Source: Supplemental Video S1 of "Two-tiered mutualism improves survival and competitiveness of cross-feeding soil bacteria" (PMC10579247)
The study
The authors isolated two bacterial strains, Bacillus sp. BP-3 and Delftia sp. DT-2, from arsenic-contaminated soil in Hunan, China. They grow them alone and together, on agar and in liquid, to test whether and how each strain affects the other.

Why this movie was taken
It films the two strains placed near each other on one agar plate. The whole round plate is seen against black. Printed labels mark BP-3 at the middle of an upper row of three spots and DT-2 at the middle position just below; the other spots are unlabelled, and each row is presumably one strain in triplicate. No fluorescent marker is described; growth shows as paler material on the blue-green plate. The meaning of the plate colour is not stated. The medium is probably ST10-1 agar at 30 °C, as in the paper's other plate experiments, but this is not stated for the movie. No clock or scale bar is visible in the two frames seen; frame interval and total duration are not given.

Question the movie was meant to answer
How does growth of each strain develop over time, and where on the plate, when the two are placed close together?

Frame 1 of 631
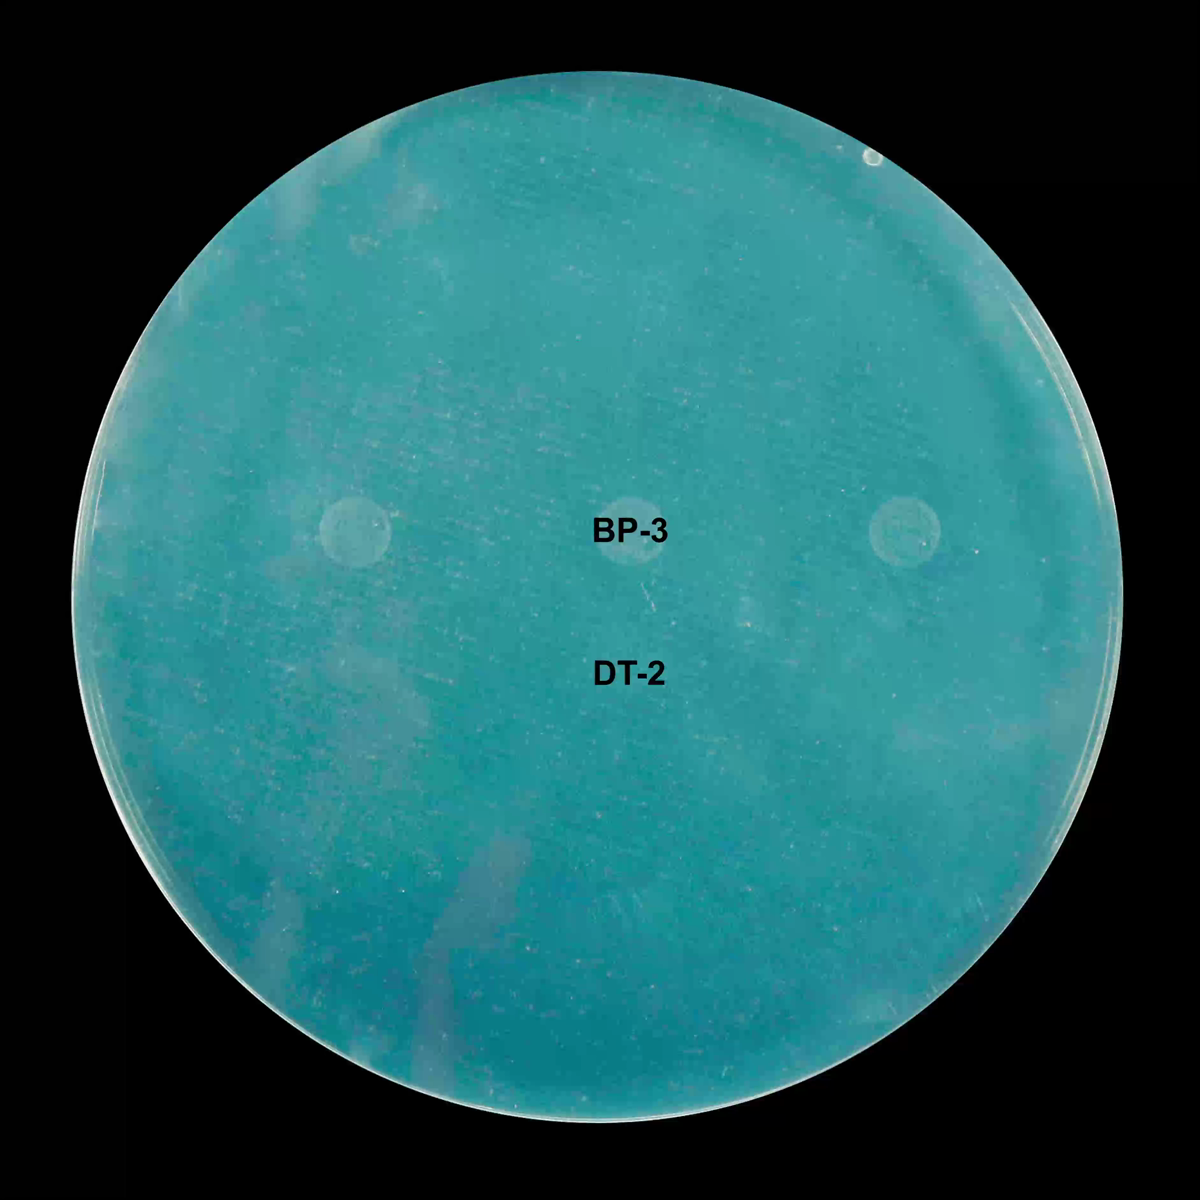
Two soil bacteria share one agar plate, close enough to affect each other through the medium. BP-3 is a Bacillus, a Gram-positive genus whose members form spores, often spread over surfaces with flagella and surfactants, and secrete enzymes and antimicrobial peptides. DT-2 is a Delftia, a Gram-negative, usually motile genus with its own secreted metabolites. Each population grows by dividing and pushing or swimming outward, fed by nutrients diffusing through the agar. The rows are much closer together than neighbouring spots within a row, so each colony's nearest neighbour is the other strain. Competition for nutrients, inhibition, stimulation or attraction should therefore appear as lopsided growth, with the side facing the partner differing from the far side.

At the start, BP-3 is confined to its three inoculation sites, each a thin, round, translucent film with a slightly denser rim. That rim probably reflects cells left at the edge of the drying drop, or early growth there. No spreading or asymmetry is visible. DT-2 forms no discernible film at its labelled position or on either side; its cells may be too sparse to scatter light, slower to grow, or added later. The agar between the rows shows no visible growth, so any interaction has yet to show itself.

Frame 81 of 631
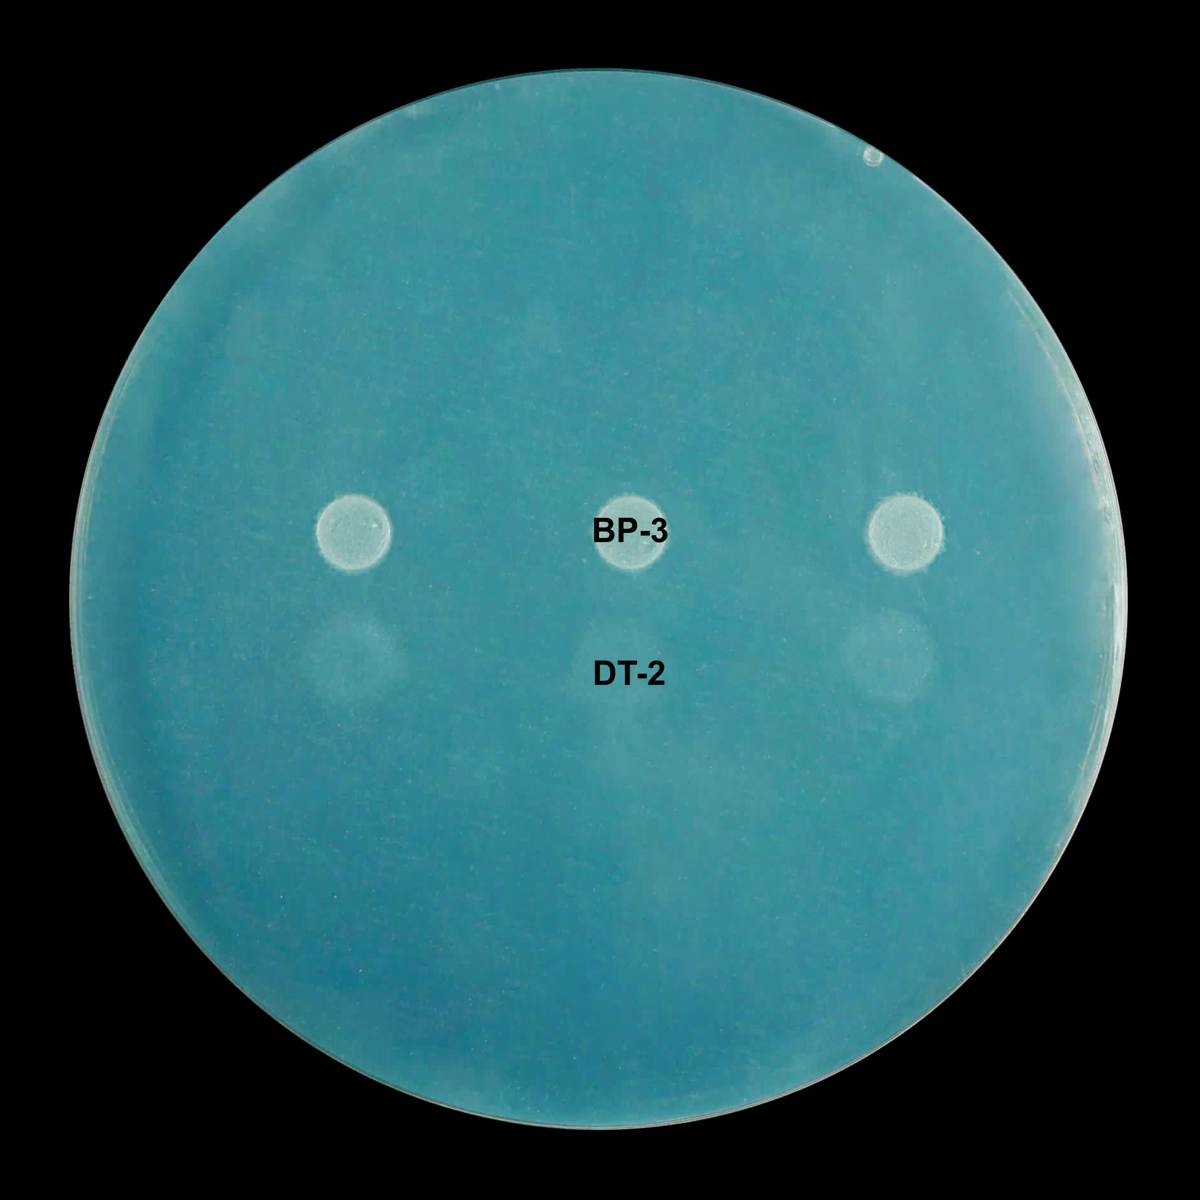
Both strains are now growing, but in different ways. BP-3 mostly builds up in place: its three films turn from translucent to pale and opaque, fastest early in the interval, while their diameter increases only slightly. Dividing cells are probably stacking and thickening the layer, perhaps with matrix, faster than the edge advances. A fine, fuzzy fringe now surrounds the colonies, so some cells have begun to move or be pushed outward, with no clear bias toward DT-2.

DT-2 emerges gradually as three faint discs, wider than the BP-3 colonies and much thinner. This favours cells that were present but too sparse or slow-growing to see, rather than added later. Their breadth and soft edges could reflect motile spreading or simply a wider drop footprint.

A strip of apparently bare agar still separates each pair, and neither partner is visibly lopsided. Nutrients and secreted molecules may already be diffusing across it, but no effect shows yet.

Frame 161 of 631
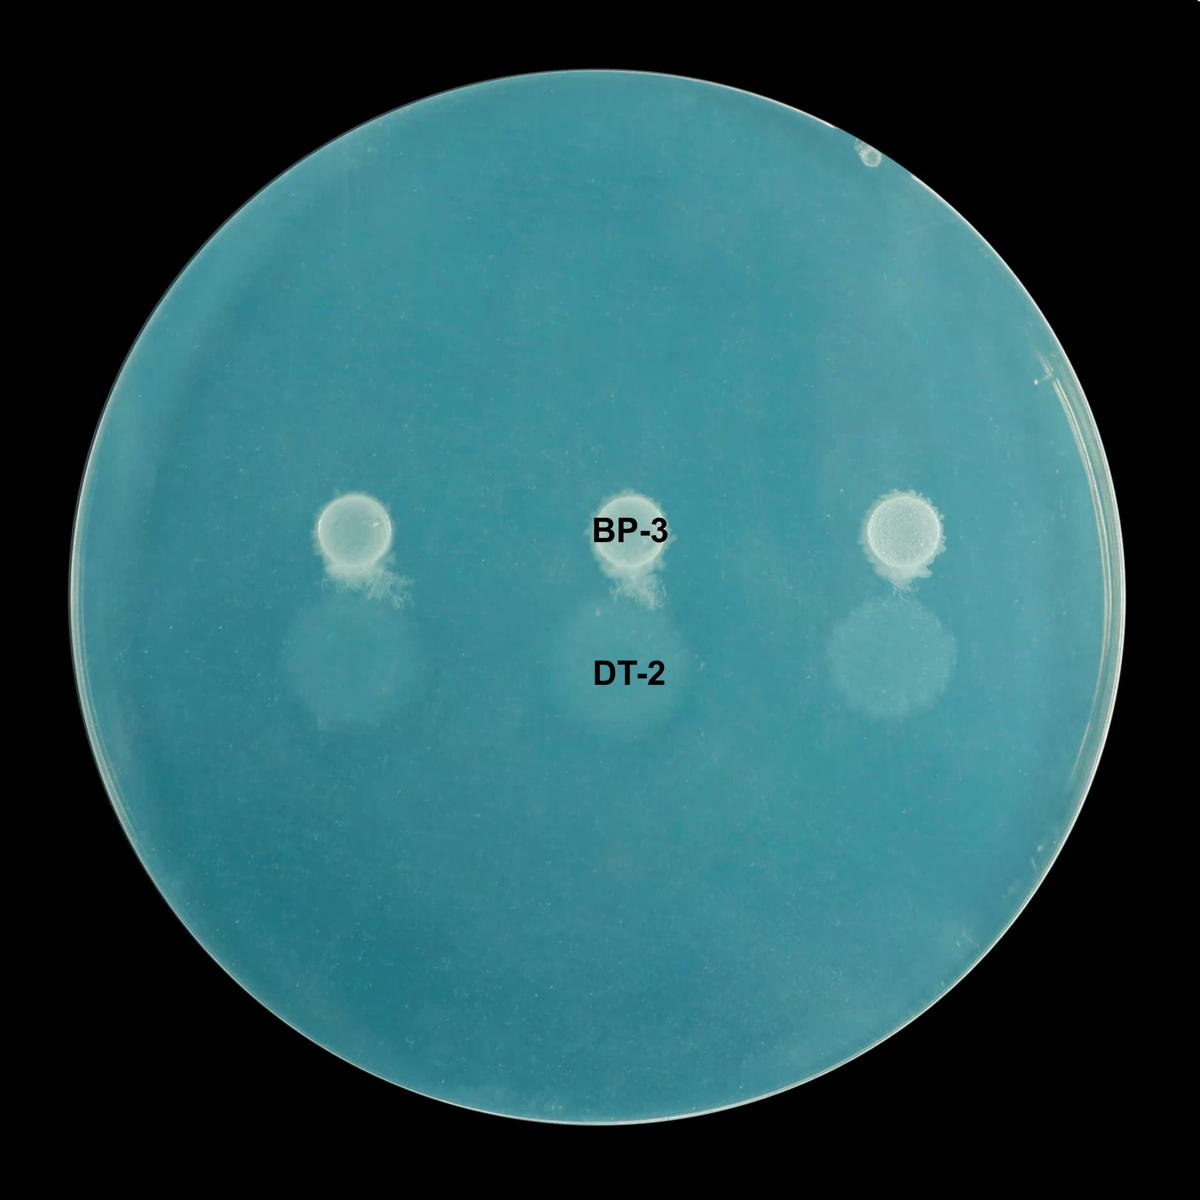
BP-3 has become lopsided toward DT-2 in all three pairs, the first visible sign of an interaction. Ragged, branching tongues leave the sides facing DT-2, long in the left and middle colonies and short and pointed in the right one, while the far sides gain only a short fringe. The dense BP-3 cores barely widen, so new territory comes mainly from these outgrowths.

The bias begins about midway, while bare agar still separates the partners, so contact is not needed to start it. A substance diffusing from DT-2 could attract motile BP-3 cells, boost their growth or, like a surfactant, ease spreading. Strong inhibition or plain nutrient shortage would favour the opposite side, but mild stress could do the reverse: in Bacillus subtilis, subinhibitory antibiotics from a neighbouring Streptomyces trigger sliding that first heads toward the competitor (PMC5821984). The direction alone therefore does not show that DT-2 helps BP-3.

DT-2 meanwhile widens by roughly a third or more, remaining thin and nearly round. This favours active spreading over a wide drop footprint, with no visible retreat yet, although the BP-3 tips now reach or nearly reach its margin.

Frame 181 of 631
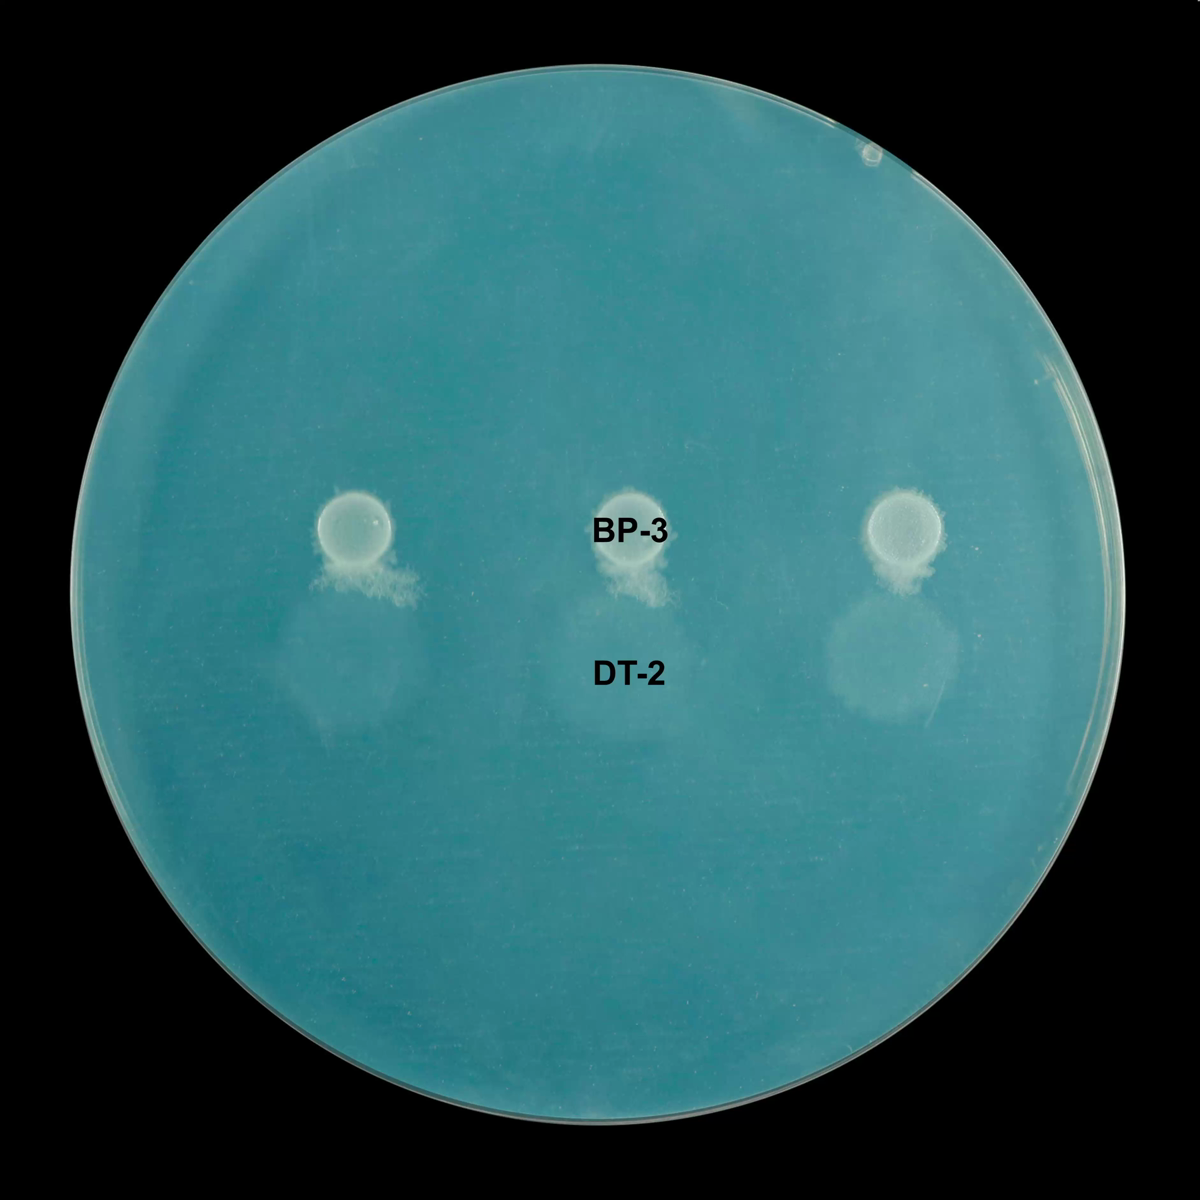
BP-3 keeps investing in the side facing DT-2, now mainly by widening and filling its outgrowths rather than pushing deeper. In the left pair, the tongue becomes a broad, ragged band spreading sideways near DT-2's margin. The middle outgrowth becomes fuller, and the right colony's thin point thickens into a wedge. Cells behind the tips are probably dividing and filling gaps between branches. The dense cores and far-side fringes barely change, so the bias persists in all three pairs.

The leading tips gain little ground toward DT-2. BP-3 may be slowing where it meets the DT-2 film, through crowding, local nutrient depletion or a short-range inhibitor, but this short interval cannot show a true arrest. Sideways filling could also follow a broad zone of stimulation or wetter agar around DT-2.

DT-2 widens only slightly and stays thin. Its fainter look is probably lower image contrast rather than lysis, and no clear invasion by BP-3 is visible.

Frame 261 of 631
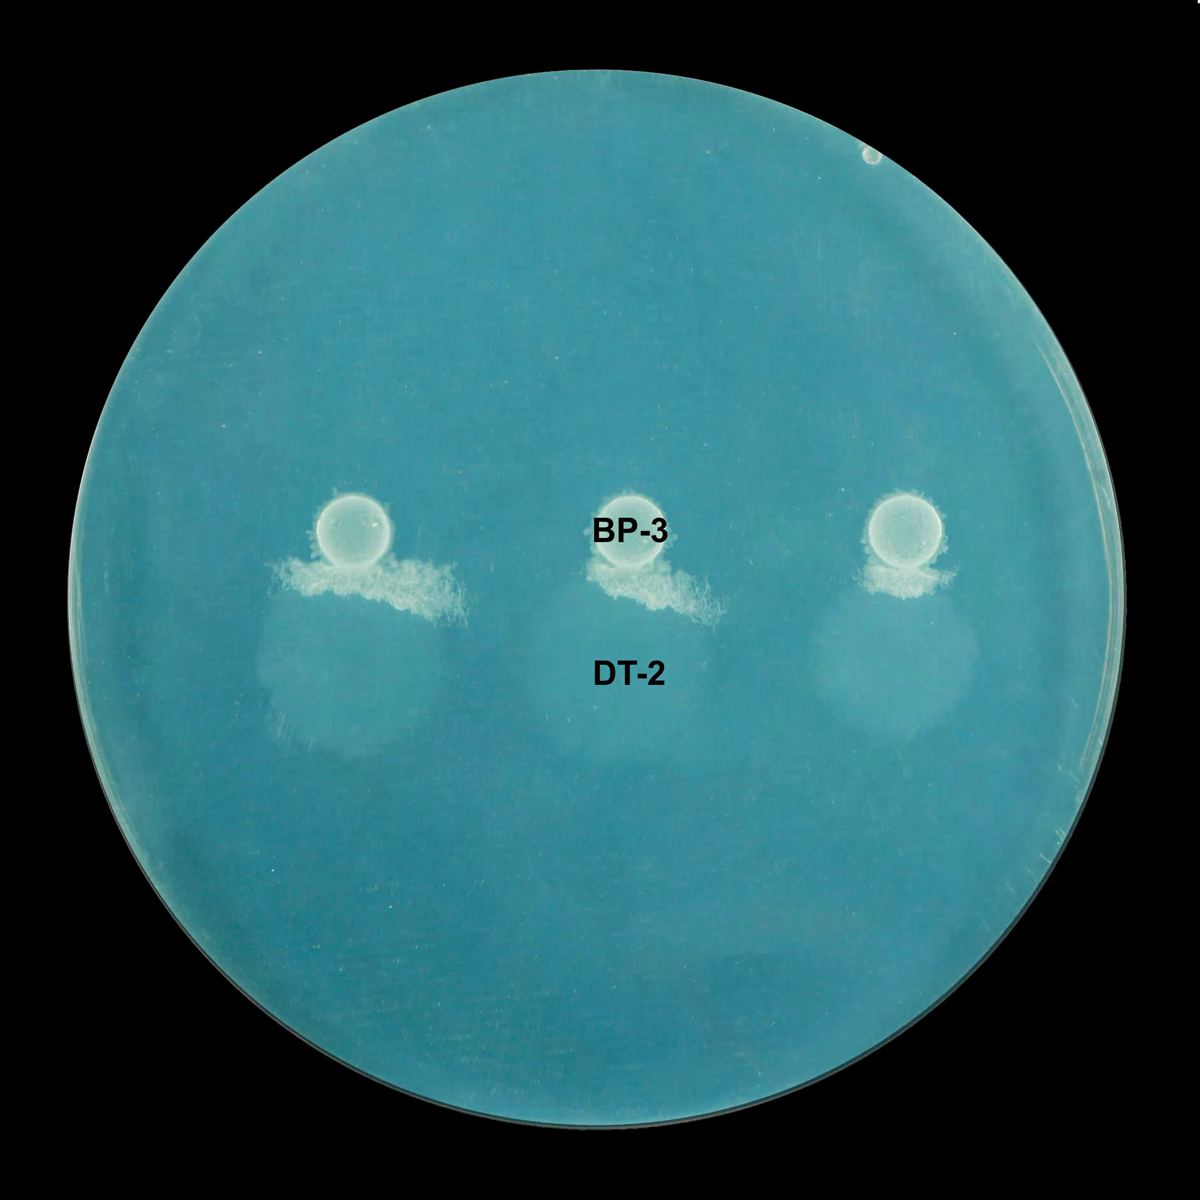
BP-3 now spreads mainly along DT-2's border rather than into its territory. The left outgrowth nearly doubles in width, most of it before the last third of the interval, and the middle one lengthens to one side. The right colony makes a shorter band. Fine, branching tips at the ends suggest growing chains or small groups of migrating cells, while the opaque middle fills in behind them. The cores and far-side fringes hardly change.

BP-3's advance directly toward DT-2 remains small, strengthening the idea of a barrier near the meeting zone. Because the bands partly follow DT-2's curved edge, BP-3 may be tracking a zone where a DT-2 product favours spreading but crowding, depletion or an inhibitor limits entry. Their uneven reach probably reflects chance early branches or local wetness.

DT-2 widens by roughly a quarter, sideways and away from BP-3, with little gain toward it. DT-2 therefore remains able to expand, with resistance, if any, local to the shared border.

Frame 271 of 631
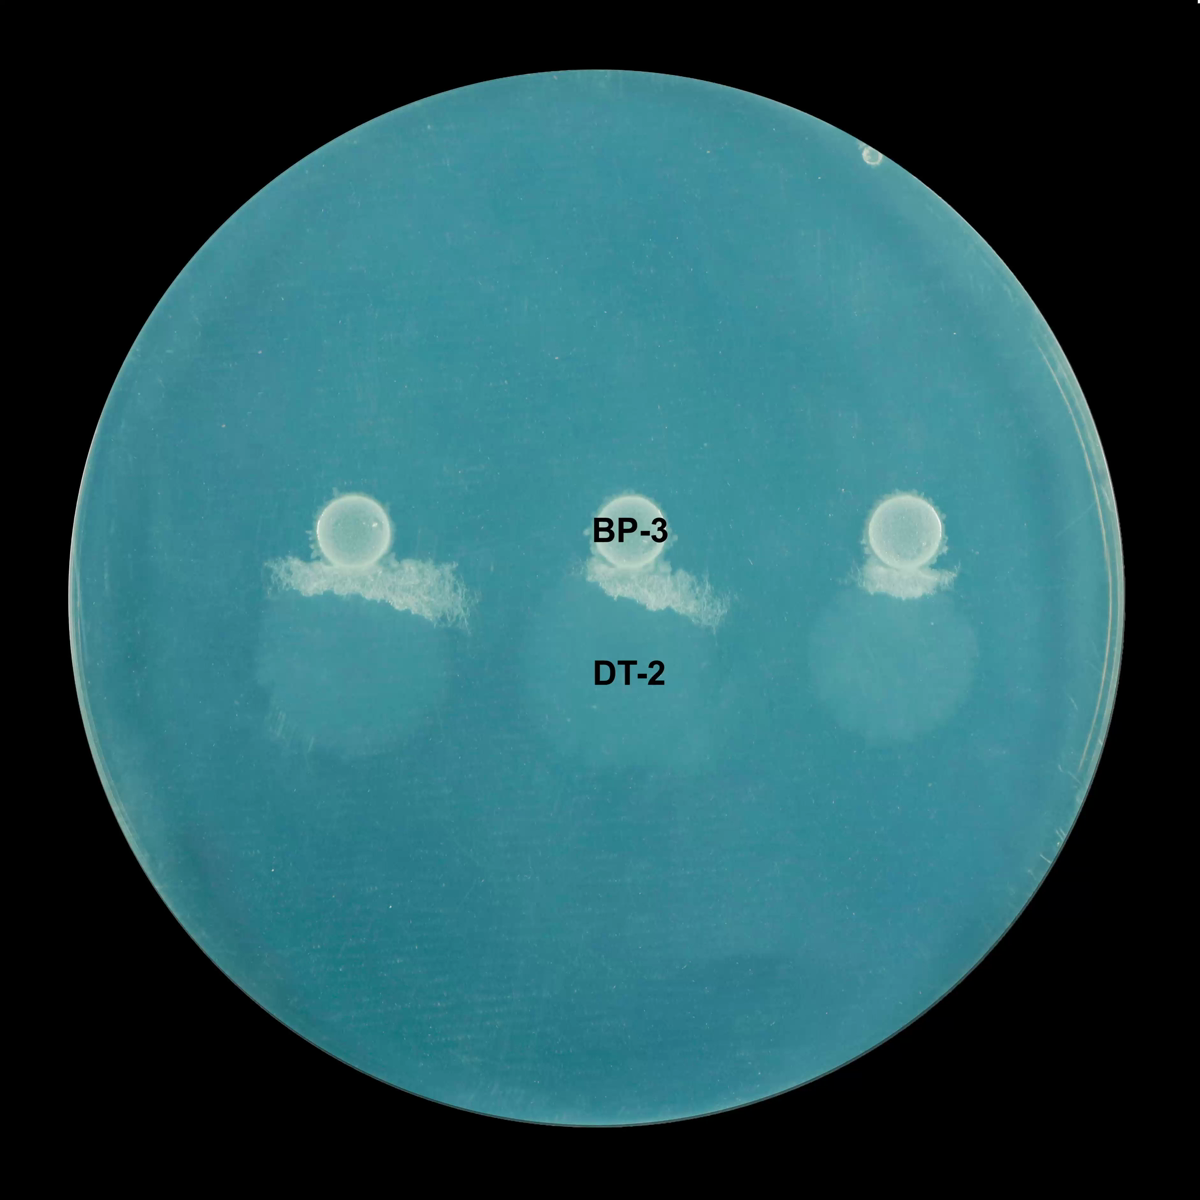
Both strains continue the pattern already set, with no new behaviour over this short interval. BP-3 gains only a thin margin, almost all of it at the fine sideways tips of the left and middle bands. The right band, the dense cores and the far-side fringes look essentially unchanged. Growth is therefore still concentrated at the ends of the outgrowths, probably because cells there reach fresh agar while those along the border face DT-2 or their own crowded kin.

No BP-3 tongue visibly pushes deeper into DT-2, which fits the proposed barrier but adds little to it, since even unhindered growth would be small over so few frames. DT-2 stays thin and widens at most slightly along its free edges, too little to measure confidently against its faint margin. It shows no clearing or retreat beside BP-3, so there is still no sign that BP-3 is killing it.

